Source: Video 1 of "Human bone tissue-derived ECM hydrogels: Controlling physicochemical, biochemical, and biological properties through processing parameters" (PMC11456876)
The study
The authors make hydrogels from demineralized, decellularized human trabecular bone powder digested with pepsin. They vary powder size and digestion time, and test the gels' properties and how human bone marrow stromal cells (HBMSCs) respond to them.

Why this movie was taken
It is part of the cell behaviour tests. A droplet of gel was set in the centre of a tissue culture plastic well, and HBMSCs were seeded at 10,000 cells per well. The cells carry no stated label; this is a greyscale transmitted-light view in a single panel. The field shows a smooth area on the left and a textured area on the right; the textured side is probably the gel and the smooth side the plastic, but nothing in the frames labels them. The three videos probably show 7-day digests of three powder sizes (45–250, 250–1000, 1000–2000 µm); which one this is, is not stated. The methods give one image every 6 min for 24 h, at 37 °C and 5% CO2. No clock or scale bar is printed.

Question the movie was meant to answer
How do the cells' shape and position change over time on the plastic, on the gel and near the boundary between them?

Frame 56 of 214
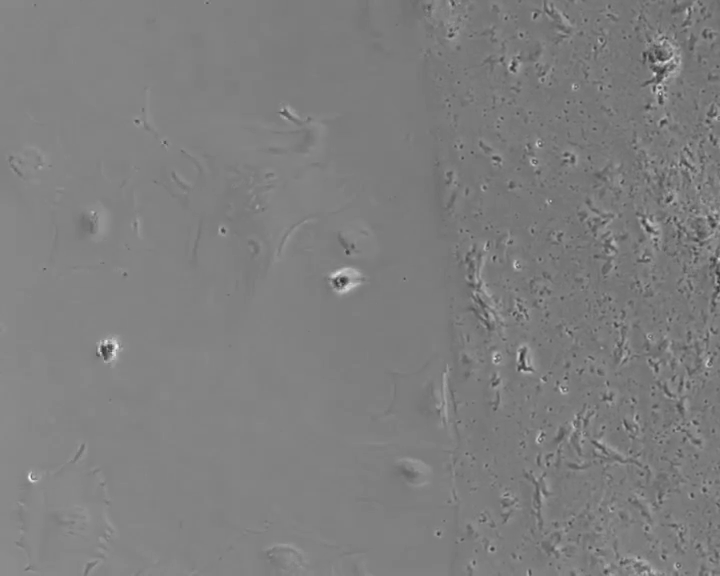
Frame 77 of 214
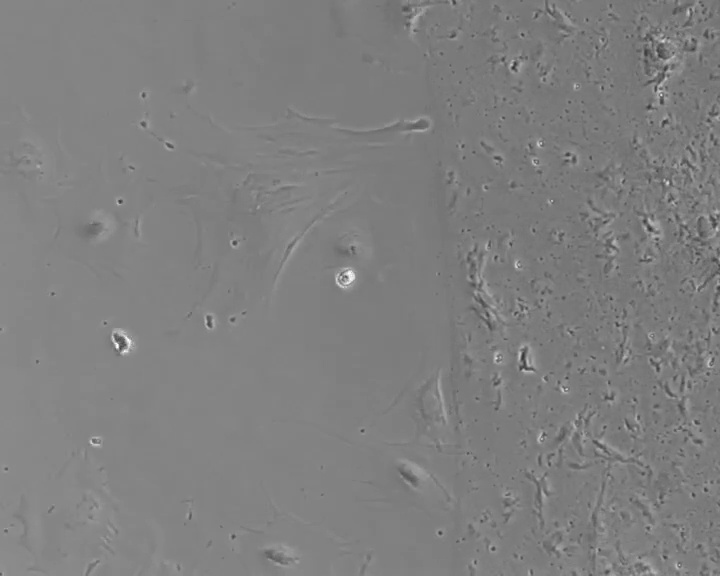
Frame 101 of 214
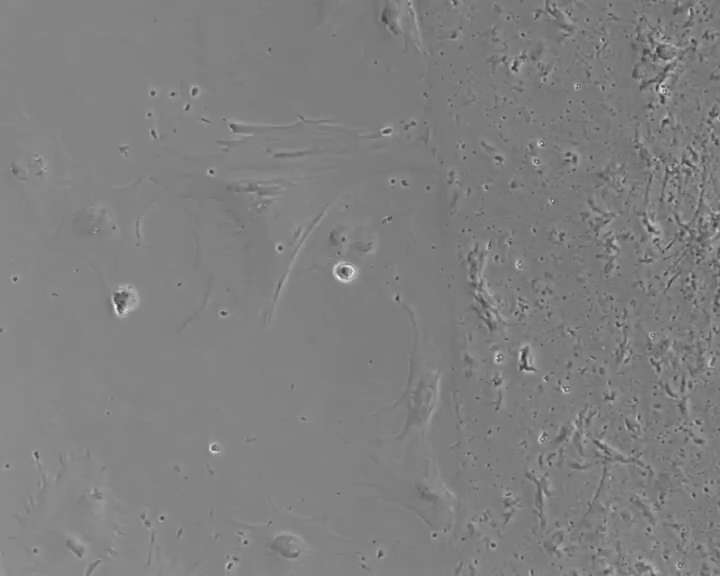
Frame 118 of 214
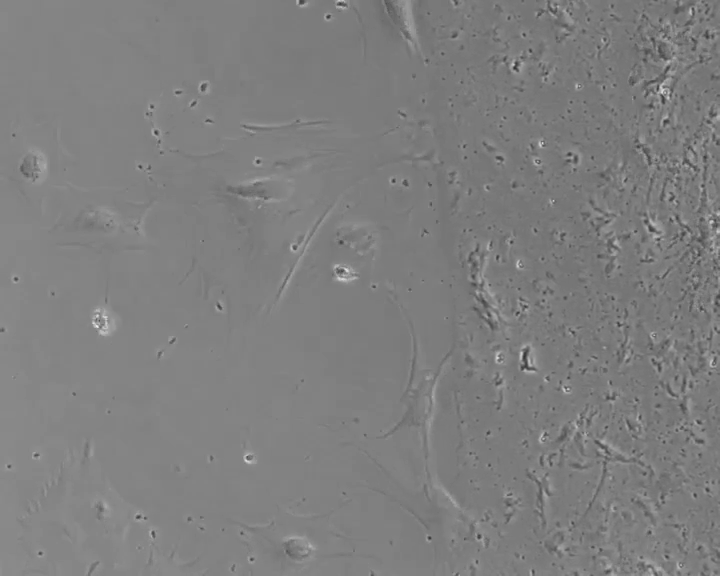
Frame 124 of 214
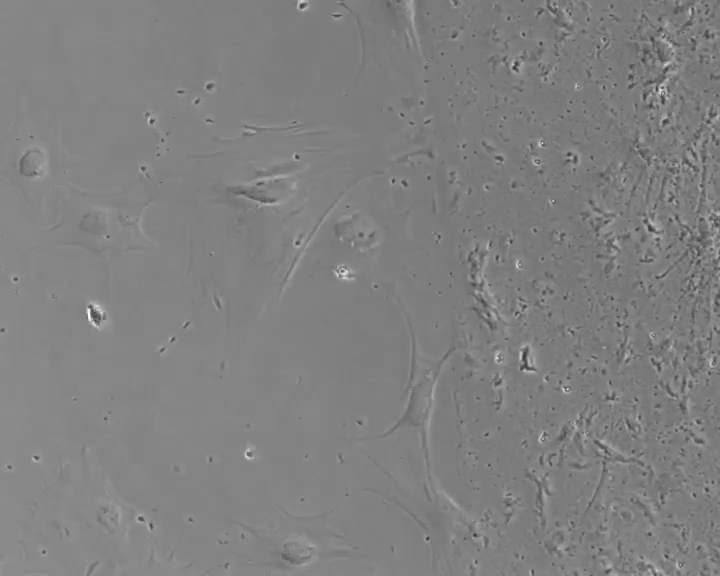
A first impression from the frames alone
A small bright round body, well under one rounded-cell width, travels far toward the gel in a stop-go pattern and then parks for hours. The notes do not describe this object. It appears at the left edge around frame 43 and sits beside the lower-left spread cell until about frame 67. It is then found steadily closer to the gel in frames 74, 77, 80, 86 and 92. It pauses around frames 98-104, steps again by 110, and stays almost fixed until about 191 before drifting slightly. The total run is very roughly nine rounded-cell widths, judged from the contact sheets. It looks too small for an intact stromal cell. Beads and fragments nearby stay in place, so uniform medium flow explains it poorly. It could be a motile anucleate fragment (cytoplast), an apoptotic body, a small contaminating blood-lineage cell, or debris carried on a lamella too thin to see. Stop-go movement followed by a long arrest fits either a self-propelled fragment or cargo handed between unseen thin cells. Its identity across frames is assumed from continuity.

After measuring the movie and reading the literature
Tiny bright body travels in bursts, then parks
One bright body, about a third as wide as a rounded stromal cell, crosses about ten cell widths of plastic in three bursts and then parks for about nine hours; in its longest burst some loose debris moved the same way, so it may simply have been carried, but in the two short bursts no moving neighbour was found.

The object is real and single (n = 1). A phase-bright sphere about 9 px wide, against 21-31 px for rounded cells, enters at frame 42 and is followed in every frame to the end. It moves in three bursts (43-46, 69-92, 104-107), covering 247 px or about ten rounded-cell widths toward the gel, then stays within a few pixels for nearly nine hours and finally slips back slightly. The stage is steady.

Why it moves cannot be settled. The tests needed, namely flow markers, a DNA and membrane dye, and faster imaging, cannot be run on this movie. What can be asked is whether loose neighbours move too, and the answer differs between bursts. In the first, 0 of 8 tracked spots moved more than 8 px; in the third, 1 of 55 did, far away. Those counts speak against a general flow, as the reader argued. Even in the main burst most debris stayed put: 20 of 24 and 31 of 34 spots in two sample windows.

Yet in the main burst some debris did travel with the body, which the reader missed. A dark rod-like fragment 40-60 px away covered +134,-47 px over frames 74-90 against +136,-23 for the body, with matching direction in 13 of 13 overlapping windows, and stopped two frames earlier. Two more fragments went right around the same frames. Of spots making a first large move in that burst, 7 of 7 went right, against 18 of 31 while the body was parked. That p value is 0.038, one-sided and chosen after the fact, so it is a hint. Step sizes of body and companion are not correlated.

I favour, at about 55%, a weakly sticky fragment or apoptotic body carried passively, catching and releasing. This is inference: the drift source is unknown and I have not shown that still particles are stuck. Carriage on a hidden lamella, a self-propelled fragment and a small blood-lineage cell share most of the rest. No lamella shows at high contrast, though compression could hide one. Shape does not change with speed.

Neither of the two other movies shows such a journey; in mmc3 a similar body forms near a withdrawn cell process, a possible origin. The nearest opened paper describes blebbisomes (PMC11906356), which are larger, bleb and move on their own; blebbing and absence of a nucleus are untested here. The source paper does not mention or mark this body. It should not be counted as a cell migrating to the gel without further evidence.

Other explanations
1. Cargo on unseen thin lamellae (about 18%). For: local parallel motion of body and companion while most debris is still. Against: no moving edge in stretched difference images, although heavy video compression could hide one; the companion crosses spread cell and bare plastic alike.
2. Self-propelled anucleate fragment or blebbisome (about 13%). For: straight runs (net/path 0.98, 0.78, 0.90), two bursts without moving neighbours, irregular outlines in some run frames (75, 77, 84, 85). Against: companion in the main run; no shape-speed relation; blebbing not resolved; about 5 µm against a published mean of 10 µm.
3. Small contaminating blood-lineage cell (about 13%). For: marrow-derived culture, phase-bright sphere, stop-go runs. Against: companion debris, and nearly 9 h parked.
4. Stage drift or tracking swap (under 1%). The gel texture shifts by about 1 px per 20 frames after frame 20, and the object is found in every frame.

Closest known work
PMC11906356 (opened at matching passages), blebbisomes: nearest. Same: a round body smaller than a cell, moving apart from cells; also released by normal human colon fibroblasts. Differs: mean 10 µm, marked blebbing, functional mitochondria and no definable nucleus shown there; none of these is shown here. Left as new if active: marrow stromal cell culture, a roughly 130 µm run and a 9 h arrest, in one object.
PMC12540046 (opened at matching passages): commentary allowing that blebbisome motility may come from blebbing and environment.
PMC12528690 (search abstract only): substrate-bound vesicles left by apoptotic cells; anchored, not travelling.
PMC9786993 (search abstract only): migrasomes; PMC11906356 gives 0.5-3 µm and no motility.
PMC8368722 (search abstract only): adherent haematopoietic contaminants in mouse, said to be unlike human cultures.

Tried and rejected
My first version called the reader's account not supported and put passive drift at 70%. The neighbour counts in a check narrowed this to one of three bursts. Other points: the first tracker lost the body at frames 105-137 and a wider search window recovered it (against). The automatic companion track jumped to cell features and was replaced by one guided by eye-picked waypoints, which favours a smooth path, so net displacement, direction and timing carry the argument. The mean step of all linked spots is near zero, dominated by fixed spots and cell edges. Elongation with speed was negative. A check returned nothing; the control script in a check stopped with an error and was repeated in a check, where one of three spots was not detected. The Fisher p of 0.038 is one-sided, from unchecked detector tracks, in windows chosen after seeing the body.

